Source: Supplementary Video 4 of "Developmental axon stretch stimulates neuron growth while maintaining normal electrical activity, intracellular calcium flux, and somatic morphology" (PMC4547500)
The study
The authors grow dissociated cervical dorsal root ganglion neurons from embryonic day 16 Sprague Dawley rats in a bioreactor. Cell bodies sit on a glass coverslip and axons bridge onto a movable Aclar film, which a stepper motor pulls away to stretch them. They use patch clamp recording, calcium imaging and soma morphology to ask whether such stretch resembles injury.

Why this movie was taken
It accompanies the whole-cell patch clamp experiments, in which a glass electrode is attached to a neuronal cell body. After recording, the electrode is deliberately manipulated away from the cell. The view is a single greyscale transmitted-light panel (it looks like phase contrast, but the mode is not stated for this movie), with no fluorescent marker. Neuronal cell bodies, axons and the patch electrode are in view. No clock or scale bar is printed, and the frame interval is not given. The file has 1015 frames, only about 200 of them distinct, so many are repeats.

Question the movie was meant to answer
How does the membrane of the neuronal cell body respond mechanically when the attached electrode is moved away?

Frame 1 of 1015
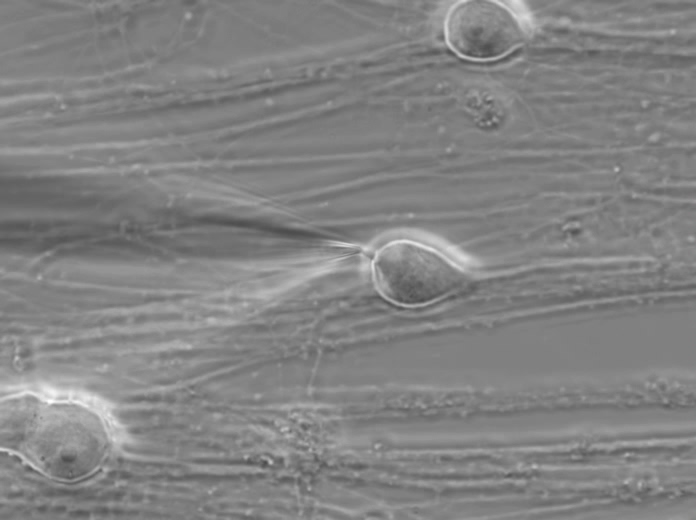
Sensory neurons from the embryonic rat dorsal root ganglion sit here among a dense, roughly parallel mat of axons, and one cell body is held by a patch electrode. Each soma is wrapped in a lipid bilayer pinned to an actin-spectrin cortex, and known membrane mechanics say the bilayer itself can stretch only a few percent in area before it ruptures. Larger deformation must draw on slack in folds and other reserves, on lipid flowing in from elsewhere, or on the bilayer peeling off its cortex. In whole-cell recording, membrane seals tightly to the glass rim and the patch inside is broken, so cytoplasm and pipette become continuous; the image cannot confirm that electrical state. Withdrawing the electrode will pull on this adhesion and test whether the membrane lets go, tears or extends.

For now the neuron appears intact. Its soma is smooth-edged and plump, tapering into a process on the side away from the electrode, much like the untouched neuron nearby. A small nub joins the pipette tip to the soma, probably membrane already drawn toward the glass by suction or slight tension. The rest of the soma keeps its rounded contour, so any pull is still local.

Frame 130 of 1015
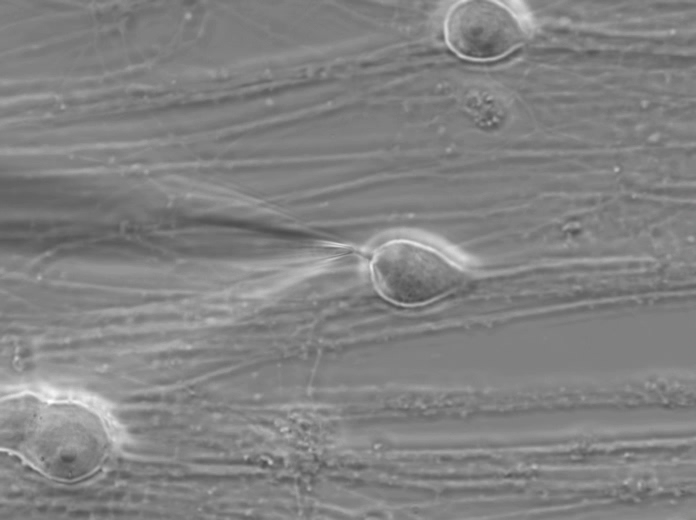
The seal is holding as the electrode begins to back away, and the neuron gives way mainly at its surface, which draws out while the cell follows only a little. The pipette tip has retreated slightly, and the compact nub has become a short, narrow neck still continuous with the soma. The whole soma, including its far pole and the start of its process, shifts toward the tip by roughly a seventh of the electrode's movement, while the untouched neurons barely move. The cell's attachments to its surroundings therefore yield slightly, and its shape hardly changes.

The neck has lengthened far more than its own bilayer could stretch, so membrane has probably been fed into it from the neighbouring surface or from folds, perhaps detaching from the cortex at its base. Whether cytoskeleton is also drawn in cannot be seen. The soma stays plump and smooth-edged, with no visible collapse or blebbing, so the material taken so far is small relative to the cell's supply.

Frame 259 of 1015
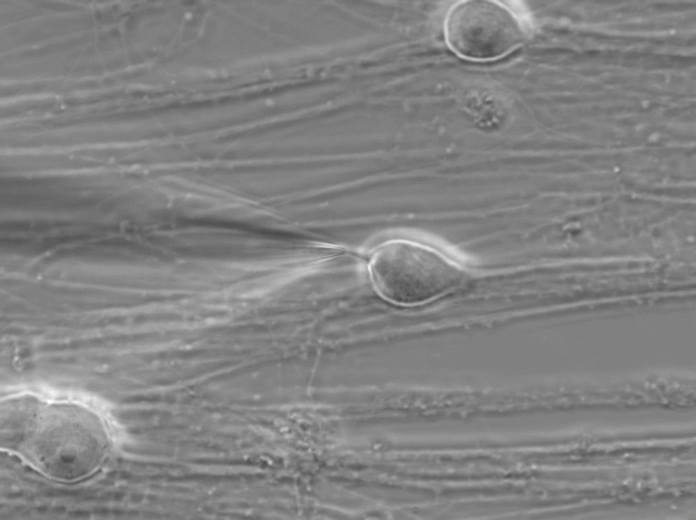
The neuron keeps paying out surface to the retreating electrode, and its neck is lengthening into a slender strand without tearing or slipping off the glass. Extension is gradual, with no sudden snap, so material is probably flowing into the neck about as fast as the pipette withdraws. The strand is about half again as long as before and still joins the soma through a slightly flared base, where membrane is probably being drawn in and may be losing its hold on the cortex.

The soma, its far pole and the start of its process again creep toward the tip together by roughly a seventh of its movement, so the cell is dragged slightly while most of the displacement is taken up in the neck. In other cells, pure membrane tethers are usually only a fraction of a micrometre wide (about 200 nm in neutrophils, PMC8230032). This strand is distinct enough in transmitted light that it probably also contains cytoplasm, and perhaps cortex; F-actin has been found in tethers pulled from other neurons (PMC3701085). The soma remains plump and smooth.

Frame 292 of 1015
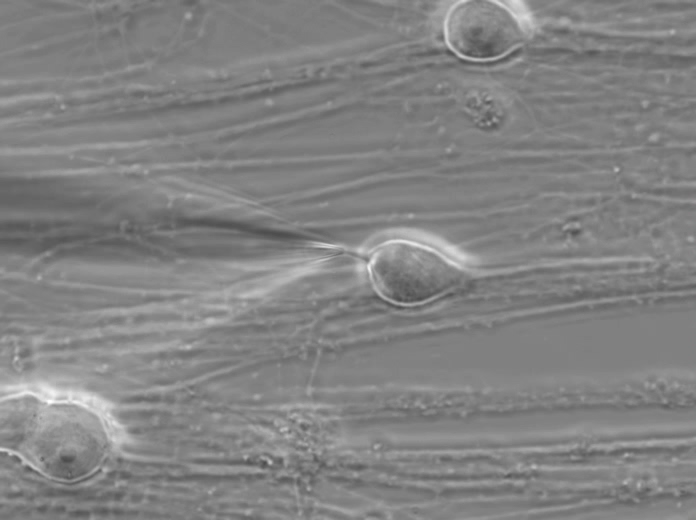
The neuron barely changes over this short interval. Its strand still joins the soma to the glass, and the electrode tip has backed off only slightly, lengthening the strand by a small fraction. The near edge of the soma does not visibly follow, so this increment is taken up mostly within the strand or at its flared base. That fits membrane being supplied locally more than the whole cell body being dragged along, though the step is too small to separate inflow from thinning of the strand.

The strand shows no break, beading or recoil, and the seal shows no slip. The link is therefore probably still below its rupture load, but tension cannot be read from shape alone. The plump, smooth soma suggests that the cortex is holding the cell's overall form, even though the cell's attachments have let it shift a little since the pull began.

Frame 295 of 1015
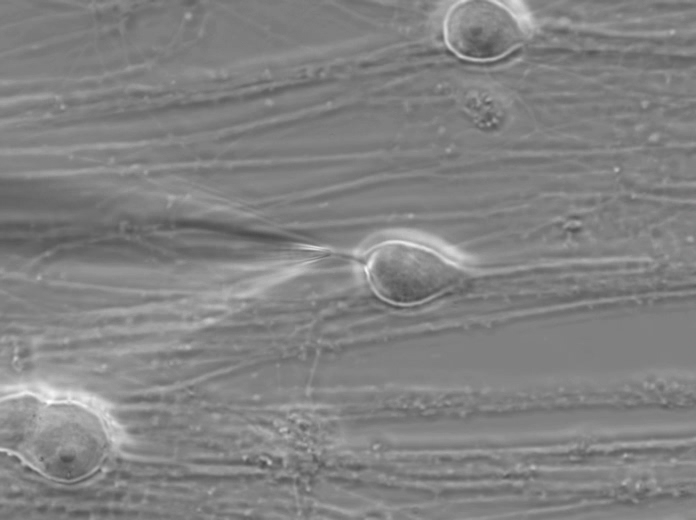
The neuron's strand is suddenly about a third longer, still joined to both glass and soma, but this is probably a gap in the recording and not a quick pull. The change falls in a single step, and in that same step the untouched somata and axons, which otherwise drift very slowly, shift by about as much as they did over all the frames before it. The speed of this extension is therefore unknown, and the cell may have had ample time to feed membrane and cytoplasm into the strand or to let it thin.

The cell body shares the load in much the same way as before. Its near edge shifts toward the tip by roughly a sixth of the electrode's movement beyond the background drift, the far pole by about a tenth and the start of the process by slightly less. The soma is therefore partly dragged and perhaps slightly elongated. That graded displacement is what a pull at one end should give when attachments along the cell resist it. The smooth outline shows no blebbing or collapse.

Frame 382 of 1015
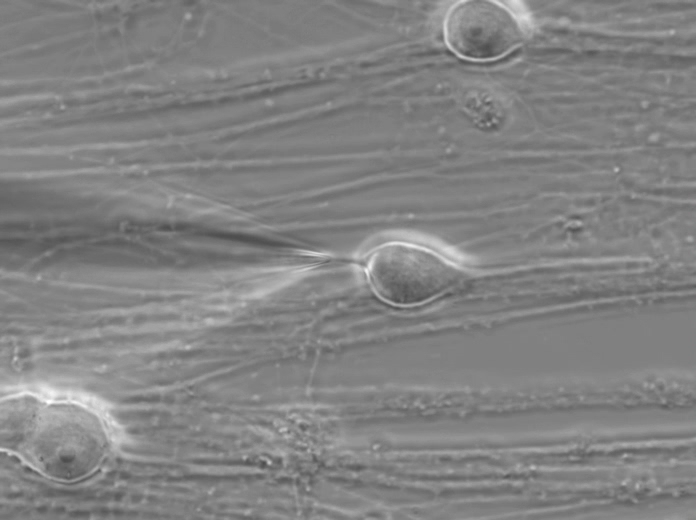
The neuron's strand is now being swung sideways more than stretched, and it holds. The electrode tip drifts slowly across the line of pull, mostly in the later part of this interval. The strand turns with it, ending more nearly in line with the soma's long axis, with little change in length. It stays fairly straight and joined to both glass and soma, which suggests it still carries some tension, although a stiff cytoplasm-filled process could look the same.

The strand turns mainly about its base, while the near side of the soma shifts only slightly with the tip and the far process stays put. In other cells, the base of a pure membrane tether can slide over the surface where cortical anchoring is weak. Any sliding here is too small to separate from the soma's own slight shift, so cortex may be holding the base. Little new membrane is needed at constant length, and the smooth soma shows no tearing or blebbing.

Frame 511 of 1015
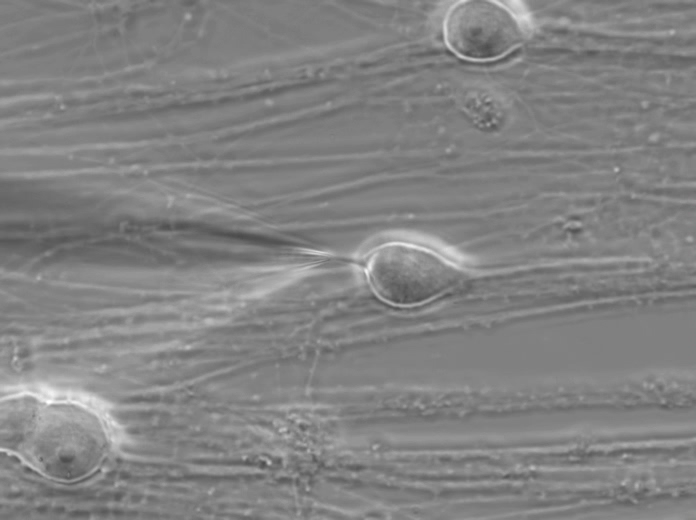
The neuron is holding its extended shape with little visible change. The electrode tip drifts slightly further sideways, then returns a little past where it began, tilting the strand one way and back at nearly constant length, and the strand stays joined to both glass and soma. It neither breaks, beads nor sags, so the seal and the strand withstand a sustained hold, although repeated frames leave the real duration uncertain.

In membrane tethers pulled from other neurons, force falls from an early peak to a lower steady value that persists while the tether is held (PMC9887938). Something similar may be happening here, but it would be invisible at constant length. The near edge of the soma does not spring back, which fits either a remaining steady pull or cortex and attachments that have partly yielded. The soma's smooth, full outline still gives no sign of gross leakage, swelling or blebbing.

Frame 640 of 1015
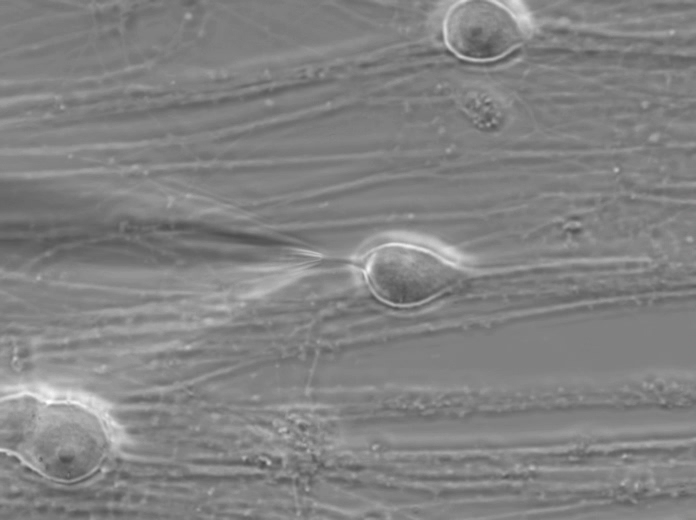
The neuron is yielding again after the hold. The electrode tip backs off slowly in the later part of this interval, and the strand lengthens by roughly a sixth while staying joined to glass and soma. The cell body follows: over the whole interval the soma moves toward the tip by about a sixth of the electrode's retreat, and its far pole and the start of its process by somewhat less. That is close to its share in the earlier slow withdrawal, so the neuron and its attachments still yield along with the strand.

Part of this shift comes before the tip starts to retreat, when the soma creeps slightly toward glass that is not yet moving away. That suggests the strand was still pulling during the hold and that the cell's attachments give way slowly under steady load.

The strand now curves into the soma instead of meeting it straight, probably because its flared base holds cytoplasm or anchored cortex that resists realigning with the pull. The soma remains plump and smooth, without blebbing or collapse.

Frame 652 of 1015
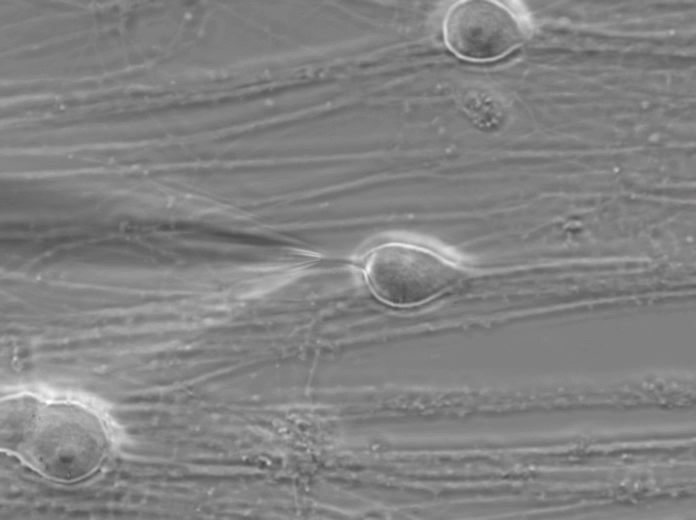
The neuron shows almost no change over this short interval. Any further retreat of the electrode tip is slight at most, and the strand stays joined to glass and soma at nearly the same length, still curving into its flared base. The near edge of the soma and the far process hold their positions, so no measurable new load reaches the cell body.

The strand survives its latest lengthening without delayed failure: it does not bead, sag or recoil, and the seal does not slip. It is therefore probably near a mechanical balance, with the adhesion to the glass opposed by membrane tension and by any cortex or cytoplasm inside the strand. Because the length barely changes, this interval cannot show whether further membrane is still flowing in from the soma, which remains plump and smooth-edged.

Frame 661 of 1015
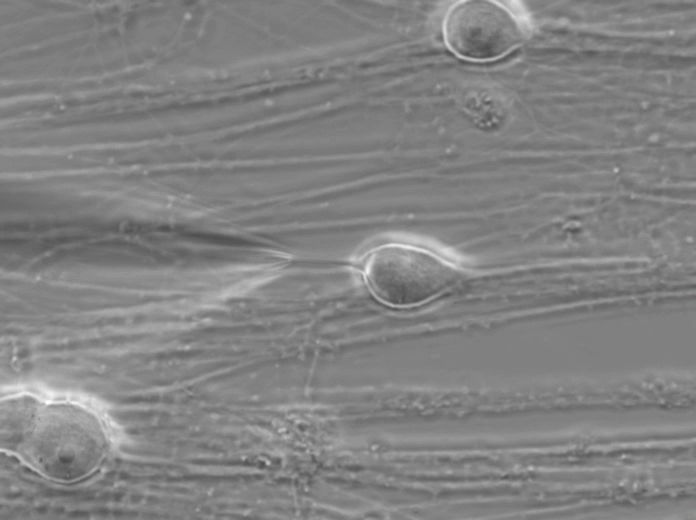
The neuron's strand is roughly 70% longer by the end of this interval and still holds. The lengthening falls in a single step late in the interval, with almost no movement on either side of it. The untouched somata and axons jump in that same step by as much as they drift over hundreds of frames, so this is probably another gap in the recording, and the true speed of the pull is unknown. Even if the strand only thinned at constant volume, its surface would have to grow by about 30%, far beyond what a bilayer can stretch. Membrane has therefore probably flowed in from the soma or unfolded from reserves.

The soma now hardly follows. Beyond the background drift, it moves by only a few percent of the electrode's retreat, compared with roughly a sixth in the earlier withdrawals, and the start of its process stays put. Perhaps cortex at the base has yielded and lets membrane and cytoplasm feed out more easily, or the slack in the cell's attachments is used up. The soma stays plump and smooth, without blebbing or collapse.

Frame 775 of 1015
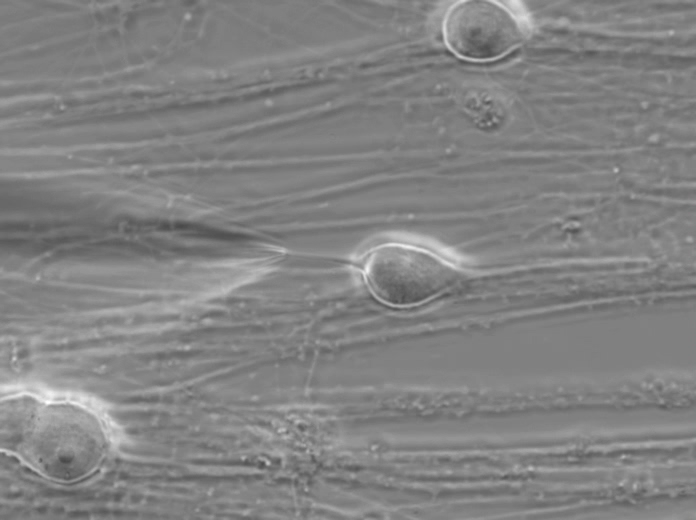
The neuron lets its strand out a little more as the electrode backs off slowly, and the strand still joins glass and soma. The tip retreats gradually, then shifts sideways late in the interval, leaving the strand roughly a tenth longer, tilted and straight along most of its length. At constant volume this would need only about 5% more surface, so any membrane inflow can be modest. The strand looks slimmer only once it has swung over a different patch of background axons, so the image gives no sound evidence that it has thinned or lost cytoplasm.

During the slow retreat the soma follows by only a few percent of the electrode's movement, although a retreat at a similar apparent pace earlier drew the cell along by a tenth or more. The smaller share is therefore hard to explain by pulling speed. It fits a lasting change, such as a base that now feeds out material more easily or attachments that have no slack left. The base keeps its place on the soma as the strand swings, so it is probably still anchored by cortex, and the soma remains plump and smooth.

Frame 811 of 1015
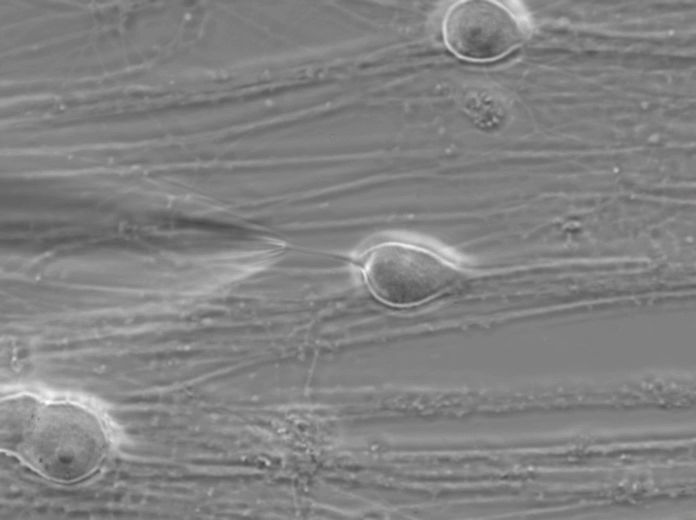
The neuron's strand is pivoting again with almost no new extension, and it stays joined to both glass and soma. The electrode tip drifts slowly sideways across the interval, which lengthens the strand by only a few percent at most, so this movement demands little new membrane from the cell.

The strand swings about a base that does not slide along the soma, as in the earlier sideways movements. This supports the idea that the attachment is anchored, probably by cortex, although a swing this small would move even a loosely held base very little. The strand now runs more directly into its flared base, with less of a bend there. That is probably because the new direction of pull better matches the base's own orientation, so it need not mean that the base has softened.

The strand remains slim and straight, consistent with continued tension, and shows no beading or recoil. The soma and its far process hold their shape and position, so the load reaching the cell body has not visibly changed.

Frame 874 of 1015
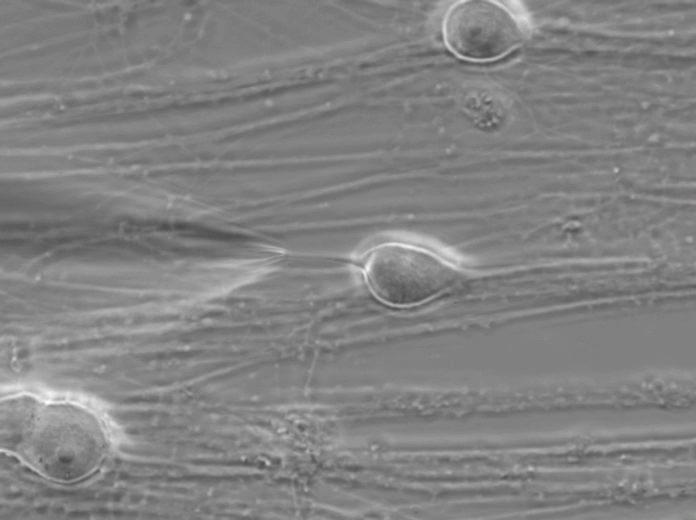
The neuron's strand is being swung back the other way at almost constant length, and it holds. The electrode tip first creeps slightly further in its earlier direction, then reverses and drifts across the line of pull, fastest near the end. Length changes by no more than a few percent, so this movement asks the soma for little or no new membrane.

The reversal partly tests my last reading. As the strand swings back, a slight bend reappears where it enters the flared base, while the base keeps its place on the soma. The bend therefore seems to follow the direction of pull, which supports a base with its own fixed orientation, probably held by cortex, and argues against its having softened. A freely mobile tether would be expected to slide toward the new line of pull, though this swing is too small to exclude slight sliding.

The soma and its far process hold their shape, so the deformation remains confined to the strand.

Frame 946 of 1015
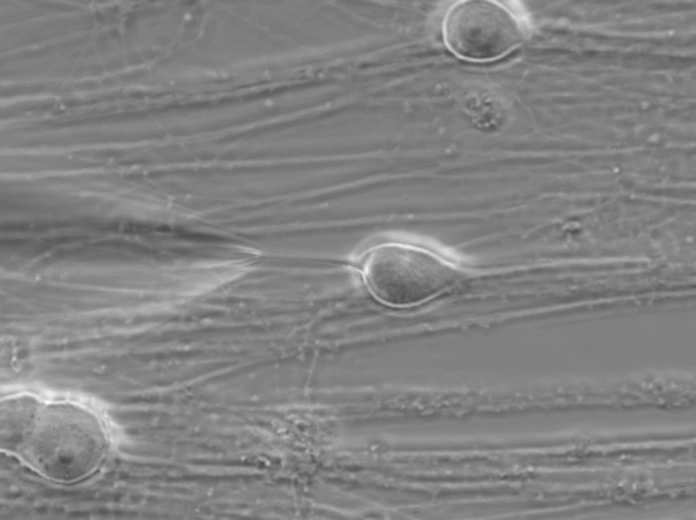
The neuron gives out more surface as the electrode backs away again, and the strand holds at its greatest length so far. The tip retreats slowly at first and fastest near the end, lengthening the strand by roughly 30% while it stays joined to both glass and soma. At constant volume, this would thin the strand by about 12% and still require some 14% more surface, more than a bilayer can stretch. Membrane has therefore probably flowed in again from the soma or unfolded from reserves, unless the strand also lost cytoplasm and narrowed further. No marked thinning is evident, but a change this small would be hard to resolve.

The soma follows by only about 4% of the tip's movement, and its process by slightly less. The share stays far below the roughly one-sixth seen early in the movie even though the tip is now moving faster in the frames. That supports a lasting change in how the pull is shared, such as a base that feeds out material fairly easily while remaining anchored. The soma shows no blebbing or collapse.

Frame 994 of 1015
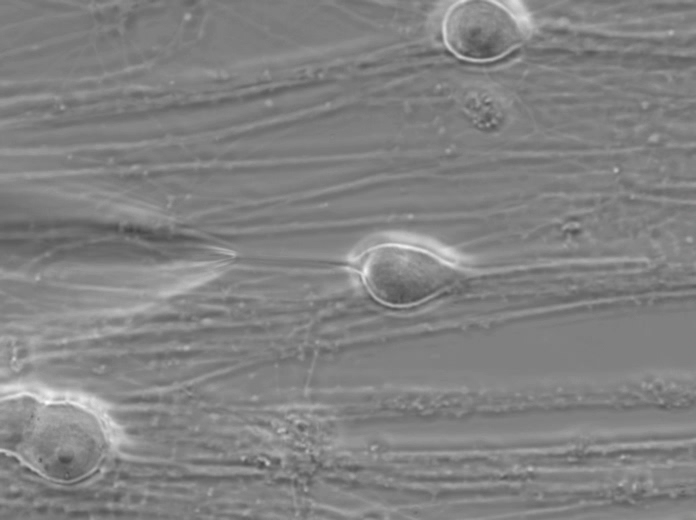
The neuron pays out its surface at a steady pace, and the strand is now longer than the soma itself. The electrode tip backs off almost uniformly across the interval, lengthening the strand by about a quarter without a break, slip or snap. The near edge of the soma barely moves and the far process stays put, while the flared base seems drawn out slightly toward the tip. Membrane, with some cytoplasm, is therefore probably still being recruited at the base.

The proportions help explain why the soma stays plump. Judged from its apparent width, which optical blur probably exaggerates, the strand holds at most about a tenth of the soma's surface and around one percent of its volume. Small folds and lipid flow could plausibly supply that without visible shrinkage. The strand remains straight and slim, without beading, so it probably still carries tension, and the movie has yet to show a limit to this supply.

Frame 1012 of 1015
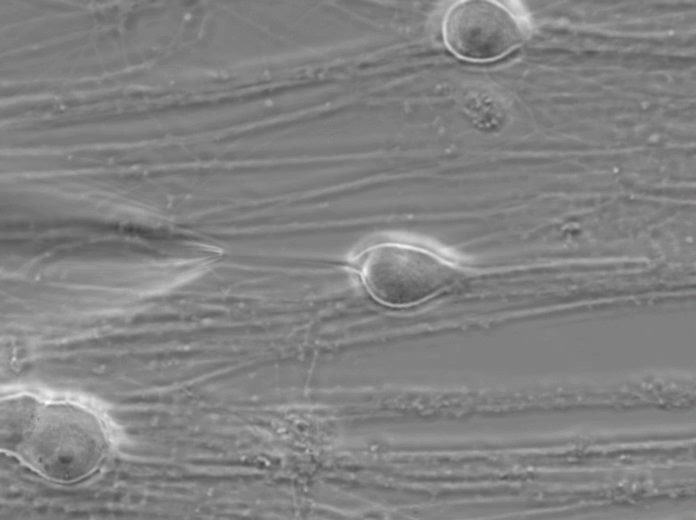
The neuron is still yielding near the end of the movie, and its strand remains attached at both ends. The electrode backs off in small steps and drifts slightly sideways, lengthening the strand by only about 6%. The soma and the far process hardly move, so the strand and its base take up the extension. The strand looks fainter toward the glass than near its flared base, perhaps because that part is thinner, with cytoplasm and cortex mostly left near the soma. A tilt out of focus or the axons behind it could look the same.

At constant volume this step would need only about 3% more surface, so it requires little or no inflow. Across the whole movie, however, a short nub has become a strand clearly longer than the soma, without visible rupture or blebbing. Bilayer stretch alone cannot explain that, so the soma surface probably deforms by flow and unfolding, with local anchoring at the base. Intact shape does not establish normal membrane permeability, and the breaking point remains unseen.

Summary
The neuron's soma is enclosed by a bilayer that barely stretches, anchored to a cortical skeleton, so a large extension needs extra surface from folds or lipid flow. Times are frame numbers, as the true interval is unknown. At frame 1 a short nub joined the soma to the glass. A slow withdrawal drew it into a narrow strand and dragged the whole cell slightly, including its far pole and process. The strand is abruptly longer at frame 295 and again just before 661. Both steps are probably gaps in the recording, because the untouched neurons and axons jump with them by as much as they drift over hundreds of frames. Between the gaps the strand was swung sideways, held and slowly lengthened. From 661 it extended and swung about a base that kept its place until 874, then lengthened to 1012, reaching roughly 1.4 soma lengths. No break, slip or blebbing was seen.

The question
The soma's membrane yields locally and extensively, staying attached to the glass and drawing out into a thin strand instead of tearing or detaching. Frames 1, 295, 652, 811 and 1012 show this progression. The soma moves less than a tenth as far as the electrode overall, so nearly all the displacement goes into the strand, and the soma's width changes by no more than about 5%.

The movie answers the question clearly for shape and only partly for mechanism. Surface recruitment is inferred from geometry, and force, membrane integrity and strand contents are unmeasured. Pulling speed cannot be compared across the gaps. Because the strand is neither released nor broken, the movie cannot separate elastic from permanent deformation or show a rupture limit. The paper's first movie appears to show this same neuron under the electrode while its axons are stretched, so the cell was not untouched at the start.

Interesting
1. The cell body's share of the pull falls. Up to frame 652 the soma follows by roughly a sixth of the electrode's retreat, and it creeps slightly even while the electrode is not retreating. From 661 onward it follows by only a few percent, in slow and faster withdrawals alike. Pulling speed therefore does not explain the change. The strand base may have softened, or slack in the cell's attachments may be used up. I am fairly sure of the pattern, not of the cause. Repeated pulls at controlled speed with force measurement, with and without actin disruption, would help.

2. The strand pivots about a base that does not visibly slide (295–382, 775–874). This suggests cortical anchoring, with moderate confidence because the swings are small. Wider swings with labelled actin and spectrin, before and after latrunculin, could test it.

3. By frame 1012 the strand looks fainter toward the glass, so cytoplasm or cortex may be concentrated near the soma and a thinner membrane tube may lie beyond. Confidence is low, since focus or background axons could explain it. Membrane, cytosolic and actin labels imaged in three dimensions would show its contents, and releasing the strand would show whether the soma reabsorbs it.

